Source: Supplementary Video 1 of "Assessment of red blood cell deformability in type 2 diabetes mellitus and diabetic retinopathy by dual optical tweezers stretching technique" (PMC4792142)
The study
The authors hold single human red blood cells directly in two laser traps, without bead handles, and measure cell length under load in blood from healthy controls and from people with type 2 diabetes with or without retinopathy.

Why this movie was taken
It illustrates the experimental sequence on one cell, seen side-on, in dilute suspension in phosphate buffered saline with 1% bovine serum albumin. The donor group is not stated. It is a transmitted-light view through a 100x oil objective on a CMOS camera; no fluorescent marker is described. One trap is fixed and the other is steered by computer. In each programmed cycle the trap separation is ramped from 5.06 to 6.47 µm over 3 s, jumped to 18.64 µm for 1 s, jumped to 2.08 µm, then ramped back over 1 s; a sequence has 5–10 cycles. Recording was at up to 80 frames per second; this file's rate is not stated and many frames are repeats. No scale bar or clock.

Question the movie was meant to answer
How do the shape, length and position of a trapped red blood cell behave as the trap separation is changed repeatedly?

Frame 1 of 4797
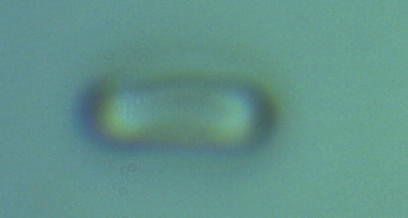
A single human red blood cell is held on edge by two laser traps, so we see its disc in profile. The mature cell has no nucleus or organelles; a concentrated haemoglobin solution fills a lipid bilayer, which is pinned to a spectrin–actin network through ankyrin/band 3 and junctional complexes. From other work, the bilayer resists area change and bending, the spectrin network supplies shear elasticity, and surface area in excess of that needed to enclose the volume lets the cell squeeze through capillaries and recover. The haemoglobin's higher refractive index gives the unstained cell its contrast and lets the traps grip it directly, probably at the thick rim at either end.

Moving one trap will test how far the cell lengthens, whether it springs back, and where it settles if a trap loses its grip. In diabetes, glycation and oxidation of haemoglobin and membrane proteins are thought to stiffen the cell, though this donor's group is unknown.

At the start the cell looks intact and close to its resting discoid shape: it is between two and three times as long as thick, with rounded ends and a slightly hollowed lower face. Neither end is drawn into a point, so any load is probably modest, but one frame cannot reveal tension.

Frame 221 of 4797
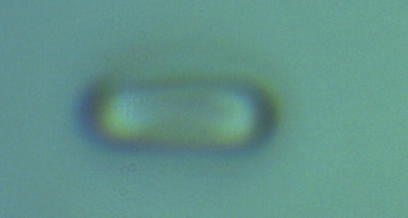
The red blood cell holds its resting form over this interval. Its two ends stay in the same places, and its length does not change beyond the small variation between moments, so the traps are restraining it without yet producing a measurable stretch. The file's frame rate is unknown, so this could be a pause before the ramp or its early part. A resting human red cell is typically 7–8 µm across, longer than the 5.06 µm starting separation, so the traps probably sit inside the rims and can move apart somewhat before they load the membrane and spectrin network.

The broad faces between the ends shift slightly, and the lower hollow looks shallower now than at the start, but these changes come and go. They may be thermal bending of a slack membrane or slight rocking of the cell in the traps; the blurred edges cannot separate the two.

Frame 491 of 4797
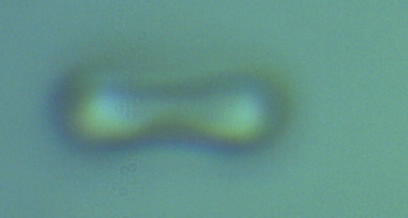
The red blood cell first holds its form, then becomes a dumbbell about a fifth longer than before. Its waist thins on both faces while the ends stay thick. The rim away from the mainly stationary one moves out throughout the lengthening, as expected if the steered trap draws one rim away while the other is fixed; the near rim first gives slightly inward and later outward. Thinning the waist lets the cell lengthen at nearly constant volume and area, by bending the bilayer and shearing the spectrin network.

At the very end the whole cell jumps the opposite way, past the former position of its steady end, by about a tenth of its length, yet stays long. Elastic recoil alone would shorten it, so probably the moving trap has lost its grip and the cell is recentring in the other. In modelling of this kind of trap, a single beam holds a red cell with its focus about 2 µm from the cell centre, near the thick rim [PMC9867239], so a cell held farther out by two traps should shift this way when one leaves.

The dumbbell forms before this jump, so it belongs to the loaded state. The ends blur as the shape changes, so out-of-plane movement may contribute and the length gain is approximate.

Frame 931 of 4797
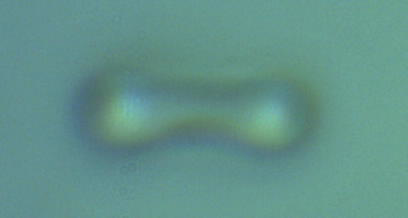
The red blood cell reverses its dumbbell and then forms it again, so the first shape change was recoverable rather than lasting. The near rim stays put while the far rim retracts steadily over about 70 frames, and the cell loses about 14% of its length. This happens while it is probably held by the fixed trap alone, so the shortening is not caused by the steered trap pushing it back. The far end then abruptly drops, the outer rim reappears across the waist and the cell shortens by another 4–5%, which fits the steered trap returning close by and regaining the cell. The whole cell then shifts toward the steered side by about an eighth of its length without lengthening, probably as the traps separate and carry it to a new midpoint. Its length then rises by only about 3%, so any gentle ramp here produces little stretch.

Later the waist thins quickly, with the far end leading, and the cell again becomes about a fifth longer while still held in place. Bilayer and spectrin network thus return to similar shapes without obvious residual deformation.

The repeat shows the capsule as the form held by close traps and the dumbbell as the form drawn out by separating ones. The blur accompanying each dumbbell suggests that tilt or movement along the beam also contributes, so the added length is not a clean measure of stretch.

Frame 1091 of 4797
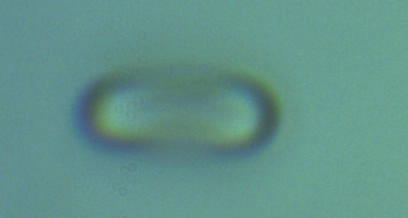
The red blood cell goes through its second release and recapture, this time more visibly in steps. Still waisted, it first jumps about a tenth of its length toward the fixed-trap side; its near rim then stays still while the far rim draws in and swings upward until the disc is visibly tilted, by roughly 10°. With its far end able to swing, the cell is probably held only by the fixed trap after the steered one jumped beyond reach. In modelling, a single beam exerts no torque that would align a red cell about the beam axis, whereas a pair of beams does [PMC9867239]. The cell then quickly levels and its waist fills, as expected if the steered trap returns close by and recaptures the far rim. Finally the whole cell moves back toward the steered side at nearly constant length, probably following the midpoint as the traps separate.

Most of the shortening, about 14% of the length, comes while one trap holds the cell. This suggests some elastic recoil of the spectrin network, so the dumbbell is not simply the cell's free biconcave profile. However, the far end sharpens before the near one, so tilt along the beam also changes the apparent length. The recovered capsule shape again shows no obvious lasting deformation.

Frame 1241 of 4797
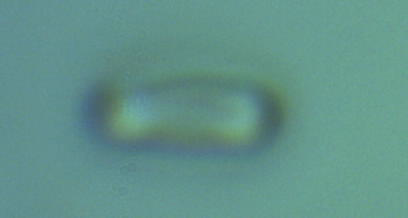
The red blood cell stays held at both ends but changes its profile without stretching. Its upper face quickly moves inward, then more slowly slopes down toward one end, while a shallow hollow appears in the lower face. The cell thus looks thinner, yet its length stays nearly constant, and only late does it shift by a few percent of that length. Any trap separation over this interval has not produced a clear stretch.

At constant volume, true thinning would need the cell to spread in some other direction, and it barely lengthens. More likely the disc is rolling about the line between its two trapped rims, tilting, or moving along the beam. Modelling of a red cell in two traps 5.06 µm apart predicts a torque that turns the disc edge-on and holds it there, and a hold along the beam several times weaker than the hold across it [PMC9867239]. A roll would therefore probably be a turn back toward edge-on rather than a free drift, and a small rise or sinking of the cell is also plausible. The faint shadow beyond the sloping end and the late blurring of both ends fit either, though bending of the slack membrane may contribute. The trap-held form is therefore not one fixed capsule, so profile thickness is a poor measure of strain here.

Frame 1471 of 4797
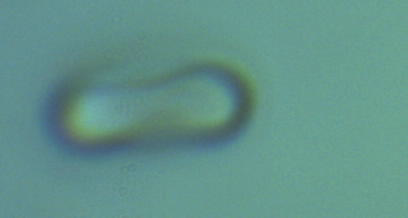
The red blood cell goes through a third load and release, and the lengthening is gradual enough to follow. After a brief hold its waist thins quickly, then its length builds by nearly a fifth, mostly as the far end moves outward while the fixed-trap end barely shifts. This fits two traps still gripping opposite rims as they separate, so the dumbbell is again the loaded state.

The cell then moves toward the fixed-trap side. The near rim jumps by about a tenth of a cell length and stays there, while the far rim keeps travelling, so the cell shortens almost to its starting length, probably in part through spectrin recoil once the steered trap jumps out of reach. The far end also swings upward, as expected of a cell held at one end, and there is no sign of recapture yet.

Most waist thinning precedes most lengthening, and both ends blur, so roll, tilt or movement along the beam still contributes and the gain is not pure strain.

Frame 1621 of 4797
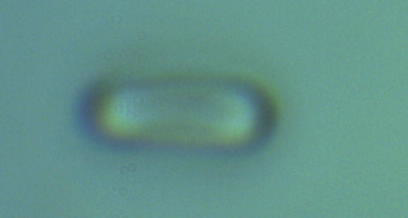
The red blood cell is recaptured for a third time and carried back to its loading position without being stretched. Its raised far end quickly drops, overshooting slightly below level, and the cell shortens by about 4–5%, as expected if the steered trap returns close by and grips it again. As the waist fills, a faint outer edge arches across the still visible hollow of the upper face. The disc is therefore probably rolling so that its rim crosses the dimple, and refilling is not all elastic recovery.

Both ends then move toward the steered side by about a tenth of a cell length at constant length, slow and stop. This matches a midpoint shift as the trap separation is ramped back up.

Finally the profile thins quickly by about a tenth while the length holds. A similar thinning followed the previous recapture, so it is probably driven by the traps reorienting the disc as they separate rather than by random rocking; the softer ends are consistent with that, though focus could contribute.

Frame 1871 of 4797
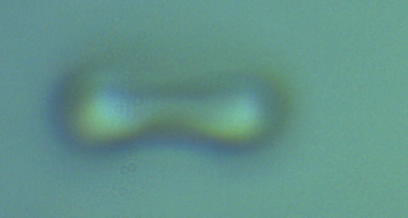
The red blood cell takes up its fourth load and then begins to come free. Its profile first keeps thinning at almost constant length, so disc reorientation and slack again precede stretch. The waist then narrows on both faces and the cell lengthens by about a fifth, mainly because the far rim moves out. The near rim first gives slightly inward, as expected if the load pulls it against the fixed trap.

At the end both rims shift together toward the fixed-trap side by about a tenth of a cell length. The cell stays long, so this is translation before visible recoil: the steered trap has probably jumped away, leaving the fixed trap to draw the haemoglobin-rich body inward. The retained dumbbell could reflect viscous delay in the membrane or partly the cell's own biconcave profile.

The near end blurs strongly during loading and regains contrast on release, suggesting tilt along the beam. The similar gain across cycles argues against obvious softening or fatigue of the spectrin network.

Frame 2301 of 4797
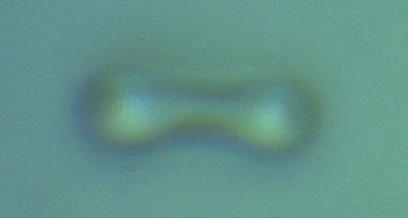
The red blood cell completes its fourth release and recapture, then takes up a fifth load. Its far rim retracts while its near rim stays almost still, and its far end swings a few degrees upward, as expected of a cell held by the fixed trap alone. Its far end then abruptly drops slightly below level and the waist fills, as after the third recapture, so the steered trap has probably regrabbed it. By then the cell is almost a fifth shorter than the dumbbell, most of the loss having come before the drop. The cell then moves toward the steered side at almost constant length, fitting the midpoint shift as the traps separate.

The profile again thins and softens before the cell lengthens. The waist then narrows abruptly, the far rim moves out and the near rim blurs and spreads; finally both ends move outward, giving a symmetrical dumbbell roughly a fifth longer than the capsule.

The near-end blur suggests that this end moves out of focus as the disc tilts or shifts along the beam. Part of the gain is therefore probably reorientation, with spectrin shear supplying the rest. The similar gain again shows no clear softening.

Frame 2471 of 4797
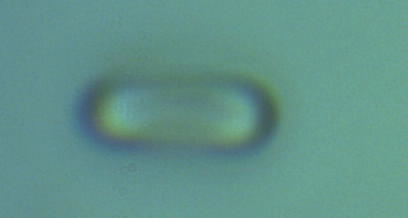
The red blood cell goes through its fifth release and recapture, again shortening in two stages. The dumbbell first jumps bodily toward the fixed-trap side; then its far end swings upward and draws in at a nearly steady pace until the cell has lost about 12% of its length, as expected once the steered trap is out of reach. The far end then drops slightly below level, and the cell shortens by roughly another 9% as the waist fills and the faint outer rim arches over the upper hollow. Finally the levelled capsule moves back toward the steered side at nearly constant length.

In other work, stretched red cell membrane recovers with a time constant of about 0.14 s [PMC5909413], so the nominal 1 s of single-trap holding should allow most of the recoil. Instead the cell is still waisted and still shortening when it is recaptured. The shortening is therefore probably paced by something slower than free recoil, such as the disc settling or turning in the remaining trap, and the last part may be the close traps rolling or squeezing it. The capsule is thus a poor zero-load reference. The sharpening of both ends may exaggerate the apparent recoil.

The repeated upward swing suggests a consistent bias rather than random thermal rotation. The recovered capsule shows no obvious residual deformation.

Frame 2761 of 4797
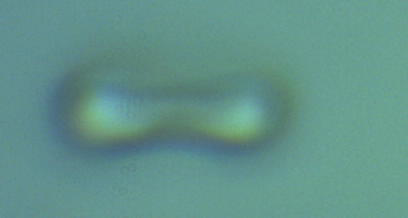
The red blood cell takes up a sixth load and begins to come free. The capsule first keeps its length, edging toward the steered side as its lower face hollows. Its waist then narrows abruptly beside the near rim while the cell is only about a tenth longer. As the far rim moves out and the total gain reaches nearly a fifth, the narrowing moves to mid-cell without obviously deepening.

If stretch alone thinned the waist, thinning should track length. Its early, off-centre start, with a broad, blurred near rim, suggests that the disc turns along or about the trap axis one end first, exposing its dimple. Later lengthening more probably includes spectrin shear.

Both rims finally shift toward the fixed-trap side by about a tenth of a cell length without shortening, probably because the steered trap has jumped away. The near rim regains contrast while the far rim stays soft, consistent with a freed far end tilted out of focus. Recoil and the upward swing are not yet visible.

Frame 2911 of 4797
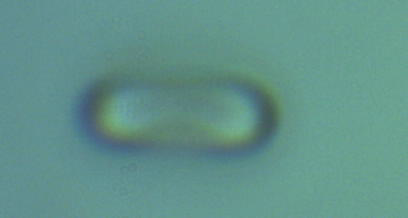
The red blood cell completes its sixth release, is recaptured and is carried back toward its loading position. Its far rim dips below level, then swings above it, moving inward and sharpening while the near rim barely shifts. A cell held only by the fixed trap would pivot like this, while spectrin recoil pulls the free end in. The far end then levels and the waist fills, probably because the steered trap has regrabbed it, and the cell ends about 15% shorter than the dumbbell.

A faint rim again spans the upper hollow, and an inner arch lies above the flattened lower face, so the disc has probably rolled to lay its rim across both dimples. The capsule then travels about an eighth of its length toward the steered side without stretching, fitting the trap-midpoint shift.

The initial dip weakens my inference of a consistent upward torque; the swing may depend on how the cell was tilted when freed. The restored capsule again shows no obvious residual deformation.

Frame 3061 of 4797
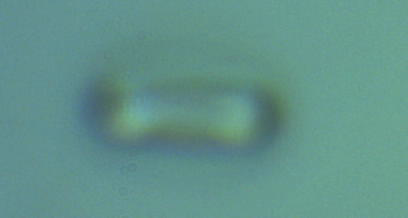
The red blood cell is entering its seventh load, but is so far reorienting rather than stretching. Its upper face first sinks gradually beside the near rim, so that it slopes along the cell. The lower face then hollows more quickly, the waist thins on both sides and the near rim blurs and spreads. Length stays constant within the blur, while both ends edge toward the steered side by only a few percent of a cell length, as expected if the trap midpoint moves while the membrane still has slack.

A faint arch now stands outside the upper face, spanning much of the cell. It is probably the out-of-focus disc margin, coming into view as the cell rolls about the line between its trapped rims, though a diffraction halo could contribute. This supports the earlier view that reorientation precedes shear of the spectrin network. The one-sided start beside the near rim recalls the sixth load, so the turn probably follows a repeatable trap geometry rather than thermal bending.

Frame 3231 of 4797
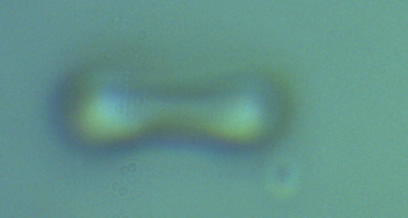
The red blood cell takes up its seventh load and then begins to come free. After a short hold, its waist pinches abruptly beside the blurred near rim, when the cell is only slightly longer. The far rim then moves outward and the near rim later gives outward too, until the cell is about a fifth longer and the waist sits at mid-cell. Again, reorientation probably comes first, with spectrin shear supplying more of the later lengthening.

The near rim regains contrast while the cell is still lengthening. Earlier I tied that recovery to release, but here it begins under load, perhaps because the separating traps pull the turned disc back into alignment.

Both rims finally shift toward the fixed-trap side by about a tenth of a cell length without clear shortening, fitting the steered trap's jump; recoil is not yet evident. A small particle arriving beside the far rim follows much of this shift, so it may be loosely attached or carried by fluid. The gain still matches earlier loads.

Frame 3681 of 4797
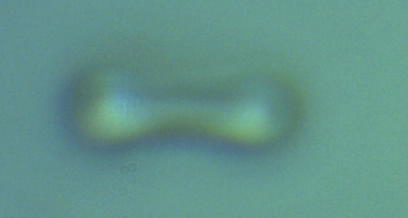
The red blood cell completes its seventh release and recapture, then takes up an eighth load. Its far rim retracts while the near rim stays still and the far end swings upward by about 10°, as expected of a cell pivoting in the fixed trap. The far end then suddenly falls below level, as after earlier recaptures, and the cell is by then almost a fifth shorter than the dumbbell. The disc levels and moves about an eighth of its length toward the steered side without stretching, probably following the trap midpoint. It then softens as its lower face hollows.

The waist next pinches abruptly beside the blurred near rim as the far rim moves out, and later the near rim gives outward and regains some contrast. At the last moment both rims shift together toward the fixed-trap side by nearly a tenth of a cell length without shortening, so the steered trap has probably just jumped away.

The total gain is again about a fifth, so there is still no clear softening of the spectrin network. The small particle follows the cell while it is being released, then passes beneath it and fades as the cell moves the other way, which argues against attachment.

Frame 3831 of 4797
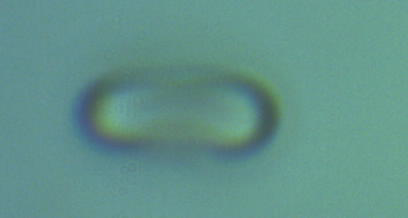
The red blood cell completes its eighth release, is recaptured and is carried back toward its loading position. Both rims move toward the fixed-trap side, the far rim about three times as far, so the cell shortens by roughly a seventh while its far end swings upward. The near rim's share is over almost at once; after that it stays still and the far rim draws in steadily.

The far end then drops slightly below level and the cell shortens a few percent more as the outer rim arches over the upper hollow, probably because the returning steered trap rolls the disc. Finally the capsule levels and moves about an eighth of its length toward the steered side at nearly constant length.

The upward swing, seen after most releases, restores some support for a consistent bias. In modelling, a single beam does not align a red cell about the beam axis [PMC9867239], so weak flow or the cell's own asymmetry could set the direction, though this is a guess. The far rim sharpens well before the near rim, so changing tilt mixes with spectrin recoil in the shortening. The capsule again shows no obvious residual deformation.

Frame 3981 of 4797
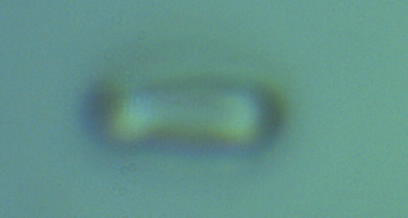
The red blood cell is entering its ninth load, and once more it turns before it stretches. Its upper face first drops quickly as the arched rim of recapture disappears, then slopes down toward the near rim more slowly. The lower face hollows progressively, while the near rim loses its crisp contour and spreads inward. Length holds within the blur throughout, and only at the end do both rims shift toward the steered side by a few percent of a cell length.

Thinning without lengthening again fits the disc rolling about its trapped rims and exposing its dimples, with the near end probably also tilting along the beam. The faint outer arch returning above the cell supports this. The changes build steadily in one direction, so slowly separating traps are a likelier driver than thermal bending.

The early separation therefore probably goes into reorientation and membrane slack, with little visible shear of the spectrin network. The same sequence recurring after eight loads suggests no obvious change in the cell's mechanics.

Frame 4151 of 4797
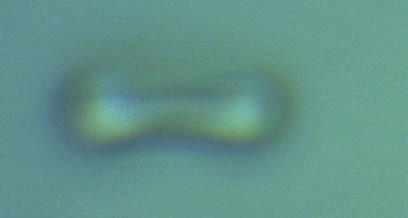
The red blood cell takes up its ninth load and begins to come free. Its waist first pinches beside the near rim, which blurs and spreads, while the cell is only slightly longer. The far rim then moves out and the near rim gives outward by less, until the cell is about a fifth longer. The waist recentres without obviously deepening, as expected if the disc turns first and spectrin shear contributes mainly later.

Lengthening slows to roughly half its early pace but continues until release. The first rapid part may include the turn of the disc, and the slower part the stretched network resisting further extension, or a trap starting to slip. The far rim fades steadily as it moves out, while the near rim regains a little contrast before the cell shifts. This exchange suggests a see-saw tilt along the beam, so apparent length still mixes tilt with strain.

Both rims then move about a tenth of a cell length toward the fixed trap, with almost no shortening. The steered trap has probably jumped away, with recoil barely begun. The gain matches earlier loads, again without clear softening.

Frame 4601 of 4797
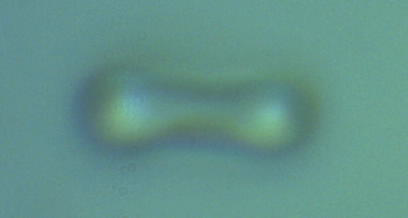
The red blood cell completes its ninth release and recapture, then takes up a tenth load. Its far rim retracts while the near rim stays still, and the far end swings upward by about 10°, again as expected of a cell held only by the fixed trap. The far end then abruptly falls below level and the faint outer rim arches over the upper hollow, so the returning steered trap has probably regrabbed and begun rolling the disc; the cell is now almost a fifth shorter than the dumbbell. The capsule then moves about an eighth of its length toward the steered side without stretching, and slowly thins and softens as its lower face hollows.

The waist next pinches abruptly beside the blurred near rim as the far rim moves out. As the cell lengthens further, the near rim regains some contrast and the recentred waist looks no thinner. Stretch alone should keep thinning it, so reorientation probably sets much of the waist's profile, with spectrin shear adding length.

The cell remains at its loading position, so release is not yet evident. A gain of about a fifth on this tenth load again argues against obvious softening, though tilt could hide a small change.

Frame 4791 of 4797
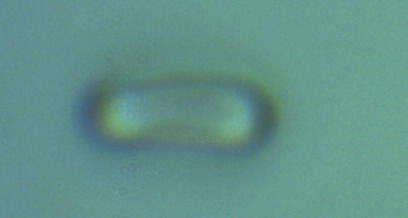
The red blood cell completes its tenth release and is recaptured and carried back to its loading position. Both rims move toward the fixed-trap side, the far one more, as the far end swings upward and sharpens; the cell loses about a seventh of its length. It then drops slightly below level, and the outer rim arches over the upper hollow as the waist fills, with only a few percent more shortening, probably as the steered trap regrabs and rolls the disc. Most shortening thus precedes apparent recapture, which favours elastic recoil of the spectrin network over squeezing by the close traps. But it proceeds gradually through the whole single-trap phase, slower than the roughly 0.14 s recovery measured elsewhere [PMC5909413] if that phase lasts its nominal 1 s, so tilt and settling in the trap probably still contribute.

The capsule next travels about an eighth of its length toward the steered side without stretching. Finally its upper face sinks and its rims soften slightly, resembling the reorientation before earlier loads.

All ten loads gave a gain of about 19–21% with no trend, and the cell still regains its capsule form, so this movie shows no obvious fatigue or lasting deformation. One cell of unknown donor group cannot reveal any effect of diabetes.

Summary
A human red blood cell stretches by shearing its spectrin network and bending its bilayer at nearly constant area and volume; the same network pulls it back. Two traps grip its haemoglobin-rich rims directly. Ten similar cycles follow, each about 458 frames. The single-trap phase (about 75 frames) and the return (about 70) probably match the two programmed 1 s steps; on that scale a cycle lasts about 6 s, a little longer than programmed. In the first, the capsule nearly holds its length until about frame 360, then becomes a dumbbell about a fifth longer by 481. By 489 the whole cell has jumped about a tenth of its length toward the fixed trap, probably because the steered trap has jumped out of reach. The near rim then stays still while the far rim draws in and the cell shortens. It is abruptly recaptured at about frame 561 and by about 625 is back near the loading position. The tenth load runs from about 4500 to 4600, followed by release and return. The disc probably also rolls, tilts or shifts along the beam, exposing its dimples, so the dumbbell mixes real strain with reorientation. At frame 4791 the cell nearly matches frame 1.

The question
The movie answers this partly. Shape and position repeat clearly: capsule (frames 1, 2471, 4791), dumbbell (near 481, 1861, 3673), jump toward the fixed trap, then return. The ten cycles are regular and without drift. Length rises by 19–21% under every load, with no trend, and recovers with no obvious residual deformation. Response to separation is not smoothly graded: the cell lengthens by only a few percent through much of the two-trap period, then by most of the rest in the last 110 or so frames before release. Trap positions are invisible and there is no scale or clock, so no separation–length curve can be drawn. Tilt and blur make the gain approximate, and one cell of unknown donor group says nothing about diabetes.

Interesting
First, the waist often pinches beside the near rim before much lengthening and hardly thins afterwards (frames 2761, 3231, 4601). The disc may reorient abruptly once slack is used up, so side-on length may not report pure shear. Modelling of this trap geometry predicts a torque holding the disc edge-on and a weak hold along the beam [PMC9867239], so a shift through focus is a rival explanation. I am moderately confident. Three-dimensional phase imaging, or ramps at different speeds and in both directions, would separate rotation from strain and reveal hysteresis.

Second, in all ten cycles most of the shortening precedes apparent recapture, nearly always with the far end swinging upward (frames 1471, 3285, 4654). It is gradual over about 75 frames, nominally 1 s, whereas stretched membrane elsewhere recovers with a time constant of about 0.14 s [PMC5909413]. Spectrin recoil alone therefore fits poorly; pivoting or settling in one trap probably slows or adds to it. Confidence is moderate for the slow pace and low for its cause. Fast imaging with a clock and orientation tracking, before and after diamide crosslinking, could isolate the recoil time.

Third, the near rim repeatedly blurs, the free end usually swings the same way, and the outer rim recrosses the dimple after recapture. The cell may have a preferred turning path, set by trap geometry, weak flow or its membrane's shape memory. Confidence is low. Swapping the steered trap or turning the cell end for end would help to tell these apart.

